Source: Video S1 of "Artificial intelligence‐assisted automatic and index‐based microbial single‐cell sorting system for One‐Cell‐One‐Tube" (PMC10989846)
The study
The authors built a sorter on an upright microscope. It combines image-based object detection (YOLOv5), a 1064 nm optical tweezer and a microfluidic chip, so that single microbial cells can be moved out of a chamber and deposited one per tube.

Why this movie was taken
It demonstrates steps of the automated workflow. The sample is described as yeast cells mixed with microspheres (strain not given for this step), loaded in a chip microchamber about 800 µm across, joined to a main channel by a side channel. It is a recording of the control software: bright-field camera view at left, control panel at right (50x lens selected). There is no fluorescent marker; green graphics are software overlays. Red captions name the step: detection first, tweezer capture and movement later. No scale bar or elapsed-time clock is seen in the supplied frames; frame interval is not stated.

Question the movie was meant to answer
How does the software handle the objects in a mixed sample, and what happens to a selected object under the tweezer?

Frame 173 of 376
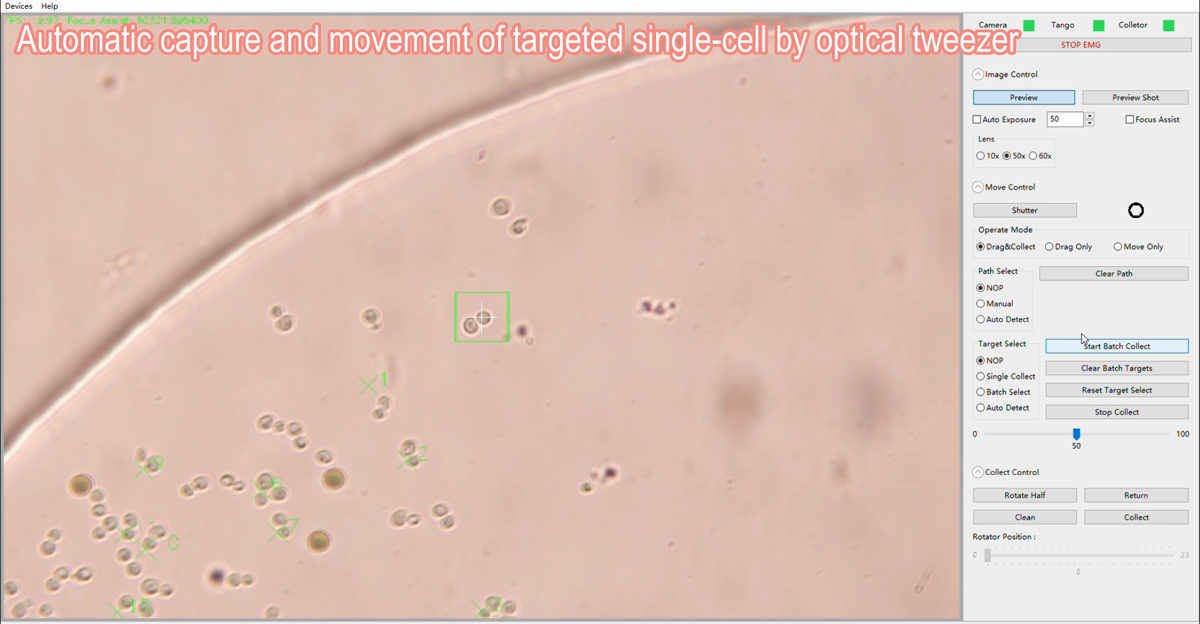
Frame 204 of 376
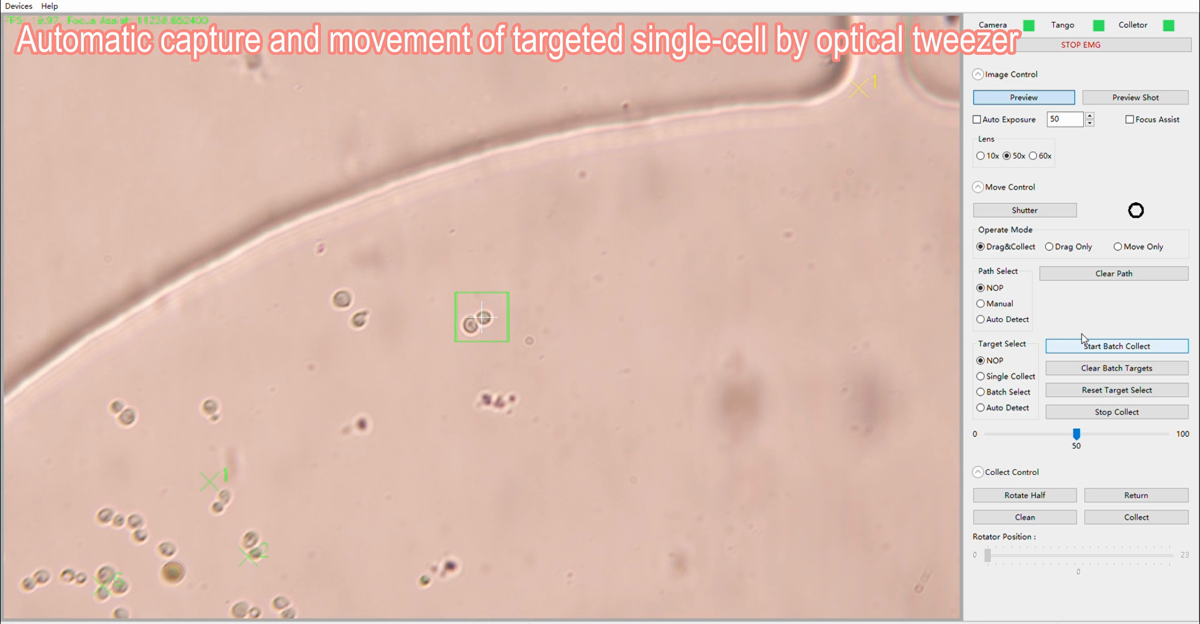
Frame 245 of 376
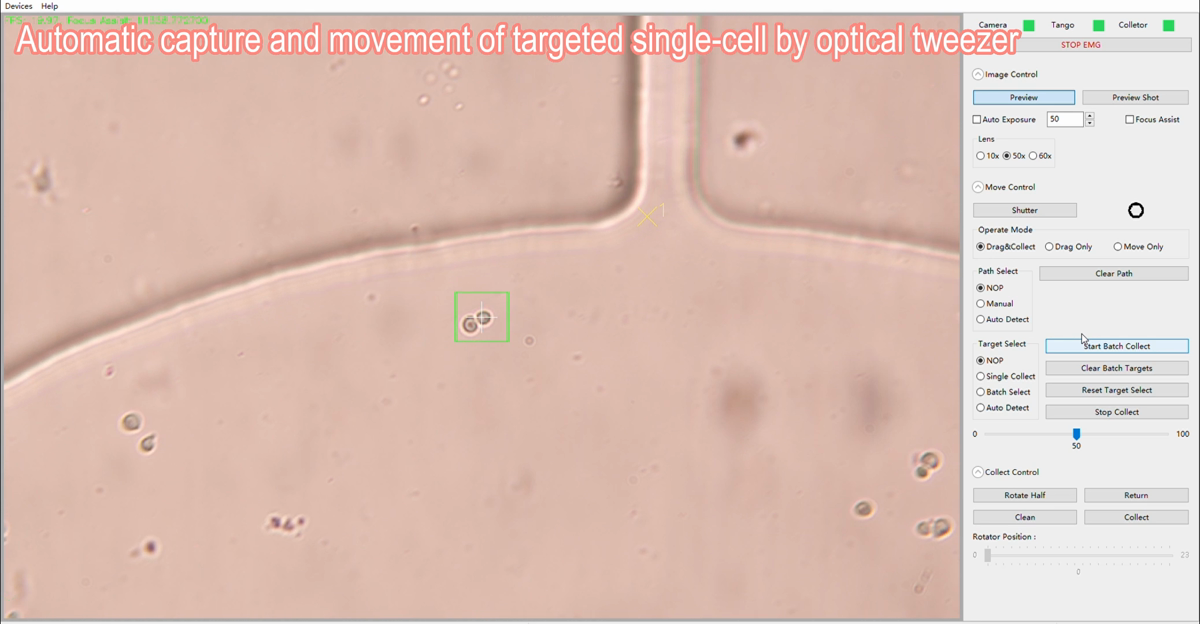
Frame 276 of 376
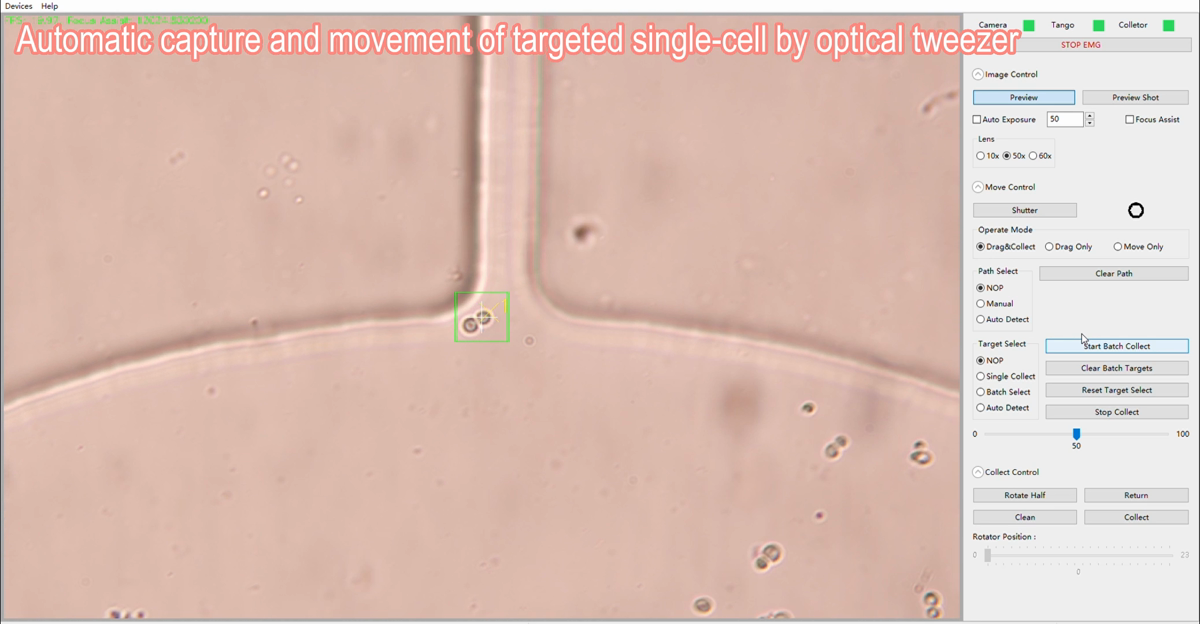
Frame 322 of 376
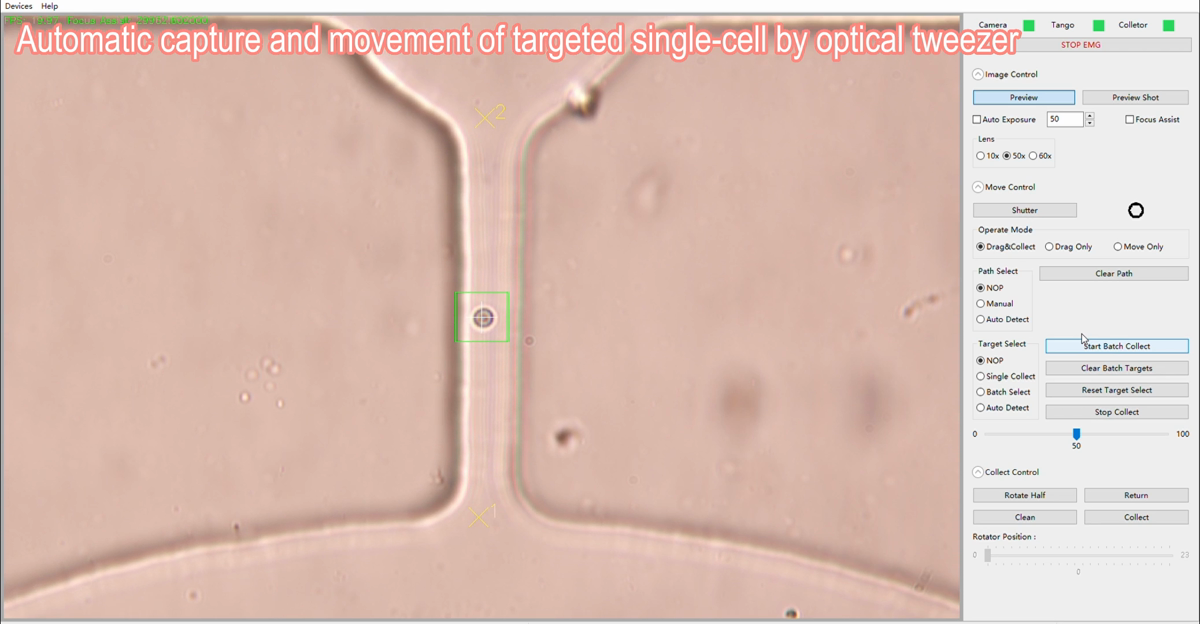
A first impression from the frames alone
The doublet stays flat in two pauses under an open trap, then stands up while being towed. Seen: with the shutter open and the chip nearly still (about frames 141-151) both bodies lie side by side. At the brief pause at the channel mouth (around 276-279) the partner keeps its diagonal place. The single-outline state appears only later, during steady towing. Established: optical torque tends to align elongated bodies with the beam, while drag opposes it, so one would expect tipping in the still periods. Inference: flat and upright may be two stable states separated by a barrier. Floor contact may block tipping at first, and a change in height, wall proximity or local channel flow may trigger it later. Weak outflow along the channel could also reduce the true relative flow even at constant stage speed.

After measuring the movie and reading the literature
A towed yeast pair tips upright late
In one filmed event, a pair of joined yeast cells held by a laser trap stays flat through one real pause and one too short to judge, trails behind the trap while towed, and only in the narrow channel appears to tip upright along the beam, within about two frames and with no stop in stage motion.

This is one pair, one flip, in one movie. The tests that would settle its cause, waiting times over many pairs, a return to flat on a speed or power sweep, known height and tracer flow, cannot be run here. The only other movie has no trapped object.

The target is not a single round cell but two joined bodies. The first pause is real: the shutter icon opens at frame 141 and the chip stays still until about 152. For those eleven frames the centres remain 16.1 px apart, as before capture, and the angle does not drift. The second pause is weaker than described: 276-278 are still moving, and only about three frames around 280-281 are at rest. The partner does keep its diagonal there, as expected, since without motion no drag turns it.

While towed, the free cell behaves as a trailer. It points along the drag direction in the chamber, 151-154 degrees against an expected 150, and at the turn it swings behind the trapped cell at the rate expected for an arm of 16 px, about the pair's own length.

The projected spacing drops at channel entry, falls slowly over 291-312, then collapses over 313-315 into one round outline. A free pair fitted the same way shows no fall. The outline is wider than either cell, and no lost partner is visible, so upright is the likely reading, though the width of one defocused cell was not tested. Mean stage speed through the flip, 4.95 px/frame, matches that before it, 4.96. Against a clean reading, spacing had risen by 2 px in the chamber, so focus or neck bending also affects it.

Alignment of elongated cells with a single beam is known, including yeast with an attached daughter (PMC6187562) and rod bacteria (PMC6911073). A red-cell model makes flat an unstable equilibrium (PMC9867239). The simplest reading is a slow start from a nearly torque-free flat posture, perhaps helped by drag and by floor contact under a beam from above, then runaway tipping. Two stable states with a barrier remain possible but untested, and the pair was already changing before the flip.

In the passages read and in all seven figures, the source paper does not discuss orientation. What is left as new is one late flip, useful mainly as a warning that a 'single' target may be a pair that later looks like one cell.

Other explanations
1) Two truly stable states separated by a barrier (reader's idea). For: flat at 290-312 and upright at 315-356 at similar stage speed (4.5-5 px/frame where measured); no tipping in 11 still frames. Against: separation was already falling before the flip; the needed test, return to flat on a speed or power sweep, cannot be run; n=1. About 15%.
2) Channel-specific trigger (height, wall or local flow). For: separation drops 2 px at entry and the one flip is in the channel. Against: entry coincides with the change of tow direction; no tracer particles; chip height not found in the passages read. Possible contributor, about 35% (overlaps with the best explanation).
3) Loss of one cell, with the remaining one defocused and so looking wider. Against: no lost body nearby, partner foreshortens and blurs at 314, outline wider than free cells. Not tested: how wide one defocused cell looks. About 5%.
4) Splice or refocusing. Against: debris motion continuous through 313-316. About 2%.
5) A stage stop or slowing releases the pair. Against: mean speed 4.95 px/frame in 311-316, unchanged from 4.96 before. A small ripple dip to 4.3 at 312 precedes the flip, but equal dips at 305-306 did not tip it. Under 5%.

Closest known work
Nearest, opened: PMC6187562, Single Cell Isolation Using Optical Tweezers. Same: states that non-spherical objects are well known to align with the beam, and reports it for yeast with an attached daughter (Figure 2G-I, Video S1), then tows the cell until it falls out. Differs: cells were lifted to mid-channel; the passages read describe no delay or flip during towing. Left as new: only the late flip during towing, in one event.
PMC6911073 (opened): E. coli in one stationary trap orient along the optical axis. Differs: rods, no flat-state delay.
PMC9867239 (opened): red-cell model, single beam; flat unstable, edge-on stable. Argues against intrinsic bistability, but another shape, NA 1.3, no floor.
PMC13626079 (abstract only): orientational bistability of magnetic dimers; a different force.
PMC5712812 (title and abstract only): yeast trapping and phototoxicity.

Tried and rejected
Dark-pixel segmentation failed where the wall or overlay touched the pair and was replaced by fitting two circles; fits at 155-156 are spoiled by the overlay. Whole-image registration in the straight channel gave apparent slowing to 2.5 px/frame at 318-337; debris tracking gave about 4-6 px/frame, so that slowing is an estimator artefact. The debris track fades after about 340 (correlation down to 0.64), so the last steps are not used. The first free-pair track failed; a corrected start worked. Free-cell appearance changes with field position, so no chip tilt or focal height was inferred. Converting separation to tilt angle was dropped because separation also rises above the free value.

